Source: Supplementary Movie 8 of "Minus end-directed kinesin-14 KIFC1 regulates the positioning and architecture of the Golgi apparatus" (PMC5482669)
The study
The authors express EGFP-tagged full-length or partial KIFC1, a minus end-directed kinesin-14 motor, in cultured human HEK293T cells, and also deplete KIFC1, to test what it does at the Golgi.

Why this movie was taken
It is a photobleaching (FRAP) recording of live cells about 24 h after transfection with KIFC1 ΔN-EGFP (residues 142-673, lacking the N-terminal tail). Green is the fusion protein. The cells were also stained with a red Golgi-Tracker, but only green appears in the frames supplied. A strong 405 nm laser bleaches a chosen area for 500 ms near the start; the paper describes the targets as EGFP-containing vesicles. Single panel, confocal, 63x objective. The stated rate is 500 ms per frame for 250 frames, played at 15 frames/s; this file has 360 frames, so its real timing is uncertain. No clock or scale bar is visible.

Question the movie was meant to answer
How does the EGFP signal in and around the bleached area behave over time after bleaching?

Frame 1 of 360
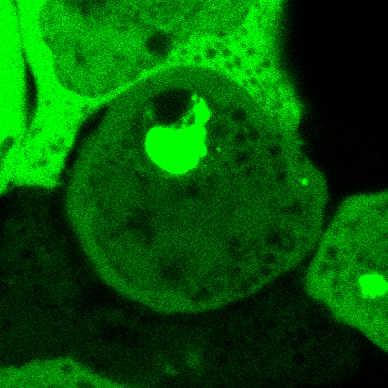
These HEK293T cells are making KIFC1 ΔN-EGFP, a kinesin-14 that keeps its stalk and C-terminal motor but lacks the N-terminal tail. In work with purified protein, full-length KIFC1 makes long runs toward microtubule minus ends only when its tail gathers several motors with soluble tubulin; single dimers do not walk far, and the tailless motor builds no asters (PMC6037785). In interphase many minus ends gather around the centrosome and Golgi, but collecting there by long-range walking should therefore be harder without the tail.

In the large rounded cell, the fusion protein is split between a dim, diffuse pool and one large, lobed mass with small satellite puncta; a neighbour holds a similar compact body. The wide, slightly dimmer centre of this cell, with darker patches that may be nucleoli, is probably its nucleus, which places the mass at the nuclear edge. Brighter neighbours carry most of the protein through the cytosol, again with less in the probable nucleus, so expression and partitioning vary between cells. Small dark compartments exclude the protein, as does a larger one against the mass, probably a vacuole, although an already bleached patch cannot be ruled out from one frame.

The mass could be motor gathered near the Golgi or an overexpression aggregate; without the Golgi channel, its identity is open. Bleaching asks whether its molecules exchange with the diffuse pool, move within it, or stay fixed. No bleaching is evident yet in the mass, but its signal is saturated, which could hide modest losses.

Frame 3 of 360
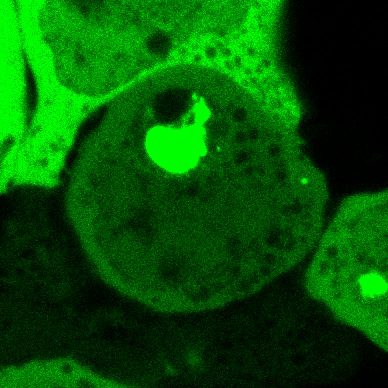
The system is essentially at steady state over these three frames, apart from diffuse ΔN signal dimming by about 4-6% in every cell together. A loss shared by all cells points to the imaging light rather than to movement of the motor; EGFP is known to settle into reversible dark states when illumination begins (PMC4169462). The motor-containing mass keeps its lobed outline, its side lobe and its satellite puncta, and the small punctum beside it and the one near the cell edge stay essentially in place. None of them visibly makes a directed run toward the mass. That fits material that is anchored or crowded together, but the interval is probably only about a second, too short to rule out slow transport or molecular exchange inside a steady outline.

The dark compartment against the mass also stays dark and sharply bounded. Soluble protein of this size usually diffuses across a few micrometres within seconds, so a bleached hole in open cytosol should soon soften and fill. Its persistence leans slightly toward a vacuole that excludes the fusion protein, though a longer interval is needed. These frames therefore serve as a pre-bleach baseline.

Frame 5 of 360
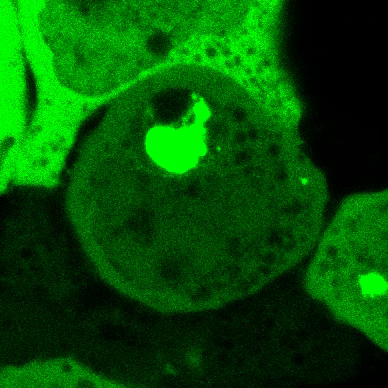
The cells did not visibly change over these two frames, and no targeted bleaching has appeared: the ΔN motor mass keeps its lobes and satellites, and the two isolated puncta stay where they were, with shifts no larger than frame-to-frame noise. The diffuse signal slips a further 0-3% across the cells, so the dimming shared by all cells is already slowing. Any binding and release of motor at the mass is therefore balanced, too slow to see, or hidden by its saturated signal.

The dark compartment beside the mass has not begun to fill, even though diffuse fusion protein surrounds it. That adds a little weight to a membrane-bound vacuole that excludes the protein, over a bleached patch of open cytosol. The brighter neighbour likewise keeps its sharp step between cytosol and the dimmer, probable nucleus. This fits a nuclear envelope slowing exchange, but a steady difference alone cannot show how fast molecules cross it.

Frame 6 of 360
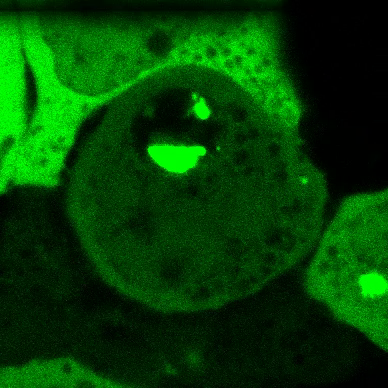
The bleach has now been delivered: the laser has switched off EGFP across the upper part of the motor mass, including the neck that joined it to its side lobe. The ΔN motor itself is presumably still there, only dark. The lower mass and side lobe survive as separate bright pieces in their original positions, so this is optical cutting, not fission or transport.

The two pools respond differently. The mass ends in an abrupt, nearly straight edge, as expected if its molecules moved little during the roughly half-second pulse, although saturation can sharpen that edge. The diffuse motor instead loses signal through the whole targeted cell: about a third in the cytosol close to the mass and about 14-16% at the far side. The drop is stepped at this cell's outline, with neighbours losing only about 2-13%, most in the cell pressed against it. A graded loss bounded by one cell fits cytosolic motor passing through the beam during the pulse. The probable nucleus also dims by about 14%, faster than import or export would easily allow, so out-of-focus exposure probably contributes. A faint fringe above the cut could be partial bleaching or early exchange.

The dark compartment predates this bleach and still excludes the protein, so an earlier bleached patch now looks unlikely. The nearby punctum and the neighbour's compact body remain bright. The dark strip along the edge of the upper neighbour spans the scan lines and is an acquisition effect, not bleaching of that cell.

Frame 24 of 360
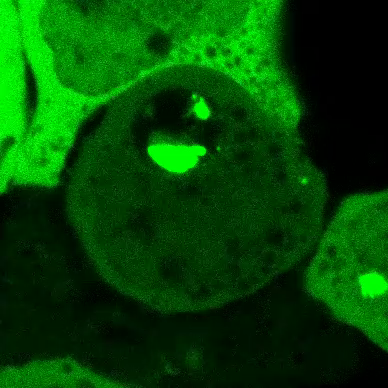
Two kinds of recovery appear over these 18 frames (perhaps 6-9 seconds). The diffuse ΔN motor remixes: cytosol between the dark compartment and the cell edge regains about 12% while far cytosol dims slightly, which restores its pre-bleach brightness relative to the rest of the cell. The free pool is therefore mobile and crosses several micrometres within seconds, as expected for soluble protein.

The bleached mass recovers only in part. The fringe above the cut brightens by about 60-75%, and its outer border moves out a little and already looks uneven, yet most of the bleached area beyond stays dark and the side lobe shows no comparable bridge. Some motor is probably exchanging over a short range, but EGFP can also return from reversible dark states within seconds (PMC4169462), so not all of this fast phase need be movement. The cut edge stays abrupt and nearly straight, so bulk flow is unlikely, although saturation could hide modest loss from the surviving piece.

Small pockets directly beside the mass stay dark although the nearby cytosol has refilled. Organelles may exclude the protein there, or their earlier signal was bound motor or glow from the mass. Neither the mass fragments nor the puncta make directed runs, so visible vesicle delivery is unsupported.

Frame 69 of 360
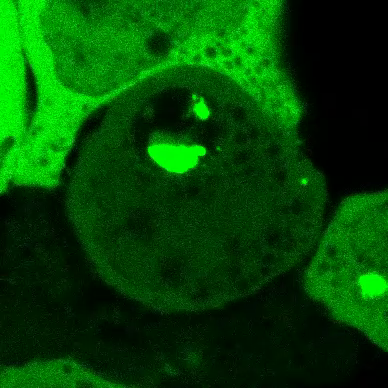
The bleached part of the motor mass keeps recovering, but far more slowly than just after the pulse: over these 45 frames (perhaps 15-22 seconds) the fringe above the cut gains about 12% while diffuse signal in the cell slips about 3-4%. A fast early phase followed by a slow one suggests that a small, readily exchanging fraction, or EGFP leaving reversible dark states, came first, and that much slower exchange follows. The fringe's border hardly advances and the cut edge remains abrupt, so most ΔN motor there appears to be held in place.

The pockets beside the mass stay nearly as dark as before, although the surrounding cytosol has already remixed. Supply of mobile motor is thus unlikely to be what limits them; exclusion by organelles is a simpler explanation. The side lobe's upper tip looks slightly slimmer, with its satellites more distinct, a change small enough to be focus drift or imaging loss. No punctum travels into the bleached area, so visible vesicle delivery still has no support here.

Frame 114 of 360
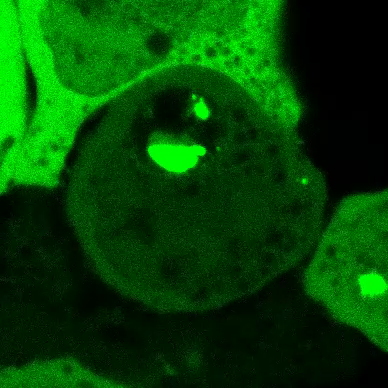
The bleached mass is still recovering, but only slowly and close to its surviving part: over these 45 frames the fringe above the cut brightens by roughly another tenth, while most of the bleached area stays dark. The fringe barely advances, and its side follows the line of the surviving piece, so the returning ΔN motor probably stays within the original body of the mass. Its source is open. Motor could pass from the adjoining bright material, but the diffuse pool is mobile and reaches the whole surface, so slow unbinding of dark molecules and rebinding of bright ones could also contribute.

The side lobe and satellites hold their positions, and no punctum enters the bleached area. The small protein-excluding compartments in the surrounding cytosol show no shift beyond measurement error either, so the stillness of the mass is not exceptional over this interval. The slow exchange favours a crowded or tightly bound assembly with a small mobile fraction, but does not distinguish Golgi-associated motor from an overexpression aggregate.

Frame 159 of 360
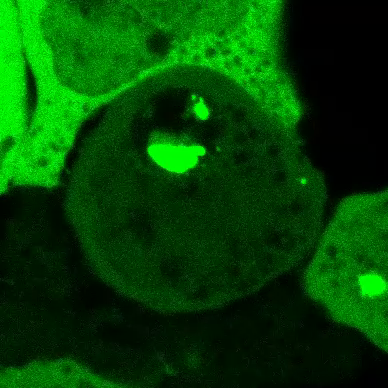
The bleached mass gains only slightly more fluorescence: the fringe beside the cut is about 3-5% brighter, while the rest stays dark roughly 50-75 seconds after the pulse. Most of the ΔN motor there therefore seems immobile on this timescale.

The fringe fills in without clearly widening. Free diffusion should push a broadening front into the dark area, so the motor is more likely rebinding close to where it enters, or crossing crowded material very slowly. Part of the band may still be incompletely bleached protein.

A weak haze on the side lobe's bleached-facing flank may be slightly clearer, hinting at similar local exchange, but it is near the noise. The pockets beside the mass remain dim although mobile motor surrounds them, so the slow step is probably binding or access at the assembly rather than diffusion through open cytosol. The punctum near the cell edge shifts only minimally, and no punctum reaches the mass, so visible vesicle delivery remains unsupported.

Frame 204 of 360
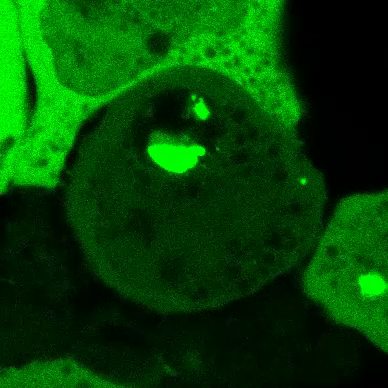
The bleached mass has nearly reached a plateau: over these 45 frames the fringe beside the cut brightens little, if at all, and does not advance, while most of the bleached area stays dark roughly 70-100 seconds after the pulse. The recovered ΔN motor is therefore probably a small fraction that can move locally, with most of the protein held in a crowded or tightly bound assembly.

The fringe keeps an uneven outer border, with a dip between two broader patches. That suggests the motor is filling pre-existing material or binding sites rather than spreading as a smooth front, although uneven bleaching could leave the same pattern.

The haze beside the side lobe has not built up, so my earlier hint of exchange there gains no support. The pockets beside the mass remain dark, and the puncta stay essentially in place. Visible vesicle delivery does not explain the recovery so far. Mobile motor in the cytosol could still feed it, but if so, capture by the assembly is slow.

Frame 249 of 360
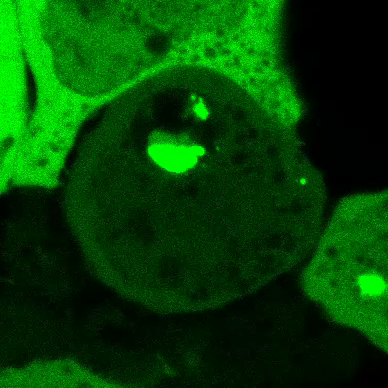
The bleached part of the mass still regains a little ΔN motor signal: the fringe beside the cut is slightly brighter and its two patches are better defined, roughly 85-120 seconds after the pulse. This corrects my near-plateau reading; exchange continues, but very slowly.

The fringe fills behind an almost fixed, notched outer border, rather than as a gradient spreading from the cut. Motor is therefore probably reoccupying a pre-existing structure with limited free sites. The fairly even filling also reopens slow binding from the surrounding pool as a source, although that pool is dim and saturation hides the gradient at the cut. Beyond the border the area stays dark, and some of it may be the protein-excluding compartment rather than unrecovered mass.

The side lobe looks slightly slimmer and its satellites fainter, which could be slow loss of motor, but imaging bleaching or focus drift would look the same. No punctum moves toward the mass.

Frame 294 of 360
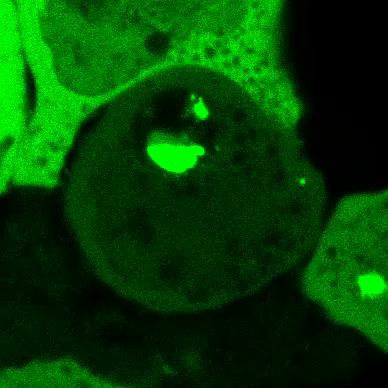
The bleached mass shows no clear further recovery over these 45 frames: the fringe beside the cut is about as bright as before, its two patches are if anything less distinct, and the area beyond stays dark roughly 100-145 seconds after the pulse. Local exchange of the ΔN motor has therefore slowed below what can be separated from noise, as expected if a small mobile fraction has mostly redistributed and the rest is tightly held. The cell's diffuse signal falls about 4% meanwhile, so a very slow gain could be masked. The fringe's outer border looks softer without advancing, which could be slight focus change.

The side lobe keeps its size and is no slimmer than before, so my earlier hint that it was losing motor gains no support. The faint haze on its flank persists without building into a bridge toward the main mass. The pockets beside the mass have not refilled, and the puncta stay in place; the one beside the mass is slightly dimmer, while the one near the cell edge keeps its brightness. Neither the mobile cytosolic pool nor visible vesicle traffic is resupplying the bleached area noticeably.

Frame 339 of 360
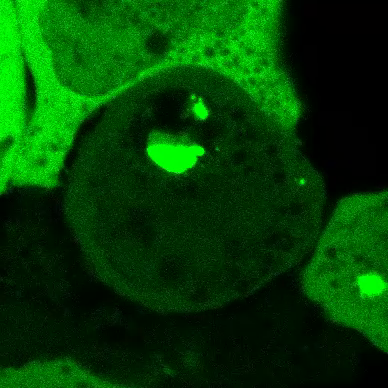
The bleached mass stays close to its plateau: the fringe beside the cut brightens little, if at all, and the area beyond is still dark roughly 115-165 seconds after the pulse. The fringe's two patches and notched border are crisp again in the same places, so their earlier softening was probably focus drift. ΔN motor therefore seems to occupy a fixed structure, with most molecules held too tightly to exchange on this timescale.

Imaging loss makes that plateau less simple. Diffuse signal in the targeted cell slips about another 3-4% in this interval and is down by about a quarter in the probable nucleus since the pulse, against roughly 8-17% in neighbours. A flat fringe in a dimming cell may hide slow continued gain, but not a large recovery. Why this cell dims faster is unclear; stronger photobleaching and exchange with dark motor in the mass are both possible. The side lobe's satellites are distinct again, so they give no sign of losing motor.

The pockets beside the mass still have not refilled, as expected if organelles exclude the protein there; some of their pre-bleach signal may have been glow from the mass. The puncta stay in place, giving no sign of vesicle delivery. This immobility fits either a Golgi-associated assembly or an aggregate.

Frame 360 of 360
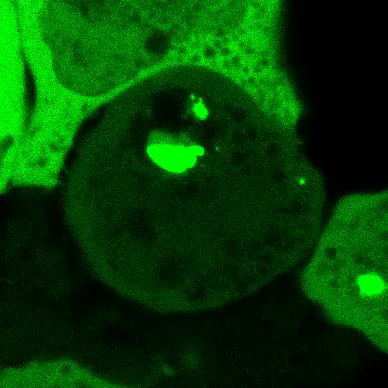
The motor mass ends the recording with its bleached part mostly unrecovered. Over these last 21 frames the fringe keeps its brightness and notched border, and the area beyond stays dark roughly 120-175 seconds after the pulse. Most ΔN motor there therefore seems held in place, with only a small fraction exchanging locally and slowly.

Nothing in the cells moves measurably in this last interval: the protein-excluding compartments, the mass, the side lobe and the puncta all hold position. Since the pulse, the mass and the compartments around it have drifted the same way by only about 2-3% of the mass's width, so the mass rides with its surroundings. Its stillness as a body is therefore weak evidence of special anchoring; the slow exchange of its molecules, in a cell whose cytosolic motor remixed within seconds, is the stronger sign of tight binding or crowding.

No punctum reaches the bleached area, and the pockets beside the mass stay dim, so neither visible vesicle delivery nor fast capture from the mobile cytosolic pool is supported. Tight binding at Golgi membranes or microtubules, and aggregation, remain possible; the Golgi channel and a full-length or motor-only comparison would help separate them.

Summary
KIFC1 ΔN keeps the stalk and minus end-directed motor but lacks the tail. In the targeted HEK293T cell it is split between a dim diffuse pool and a dense mass with a side lobe, at the edge of the probable nucleus. These hold position before bleaching (frames 1-5), while every cell dims by about 6-9% from imaging. At frame 6 the pulse removes EGFP from the upper mass and its neck, leaving an abrupt cut. Diffuse signal drops at once through the same cell, by about a third near the mass and 14-16% far away, and much less in neighbours.

The two pools then diverge. Cytosol near the mass regains its pre-bleach brightness relative to the rest of the cell by frame 24 (about 6-9 seconds), so that pool is mobile. The bleached mass regains signal only in a fringe above the cut: fast to frame 24, when about half of the eventual gain is reached, slowly to about frame 249, then flat to frame 360 (about 120-175 seconds after the pulse). The fringe's border moves little after frame 24 and stops near the old notched edge of the main body. Some of the area that stays dark is the compartment that excluded the protein from the start. The Golgi cannot be identified here.

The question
The movie answers this partly. In the mass, EGFP drops sharply at frame 6 and recovers weakly, in a fast and then a slow phase; frames 6, 24, 114 and 249 show this, and frame 360 shows the area still far dimmer than the surviving piece. The neck and the part near the side lobe stay largely dark. Around the mass, open cytosol remixes within seconds, while small pockets beside the mass do not refill. No visible punctum reaches the bleached area, and the surviving pieces keep their places. This fits a small exchanging fraction in a mostly immobile assembly, surrounded by mobile motor. Reversible EGFP dark states could supply part of the fast phase. Diffuse signal in the targeted cell's probable nucleus falls by about a quarter after the pulse, so the late plateau may hide slow gain. Saturation, dimming and uncertain timing prevent a recovery percentage or rate, and the source of the returning motor is unresolved.

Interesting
The same fusion protein remixes within seconds in the cytosol but stays mostly fixed in the mass. The paper's other bleaching movie, most likely of KIFC1 Motor-EGFP, shows the same pattern: a cytosol-wide drop and a mass that recovers little. The motor region alone may therefore be enough for slow exchange, though two cells cannot settle it. Confidence is high for the contrast here, moderate for the comparison. Test with repeated unsaturated bleaching of both constructs, and with nocodazole.

The main body refills weakly up to near its old edge, while the neck and the side near it stay dark. The mass may contain regions with different exchange, although uneven bleaching could do this. Confidence is moderate for the pattern, low for the cause. Test by bleaching each region separately. The mass and side lobe also border a dark compartment, so the motor may coat membranes, or an aggregate may simply press against them; Golgi, lysosome and aggregate markers would help.

In the bright upper neighbour, and more weakly in the targeted cell, the probable nucleus is dimmer than the cytosol. In the paper's time-lapse movie that is most likely of the same construct, most nuclei are much darker than the cytosol. KIFC1's tail carries a nuclear import signal, and mutating that signal leaves the protein in the cytoplasm (PMC6534603), so deleting the tail probably retains the motor there. Confidence is moderate. Test with a DNA stain, the full-length protein and an added import signal.

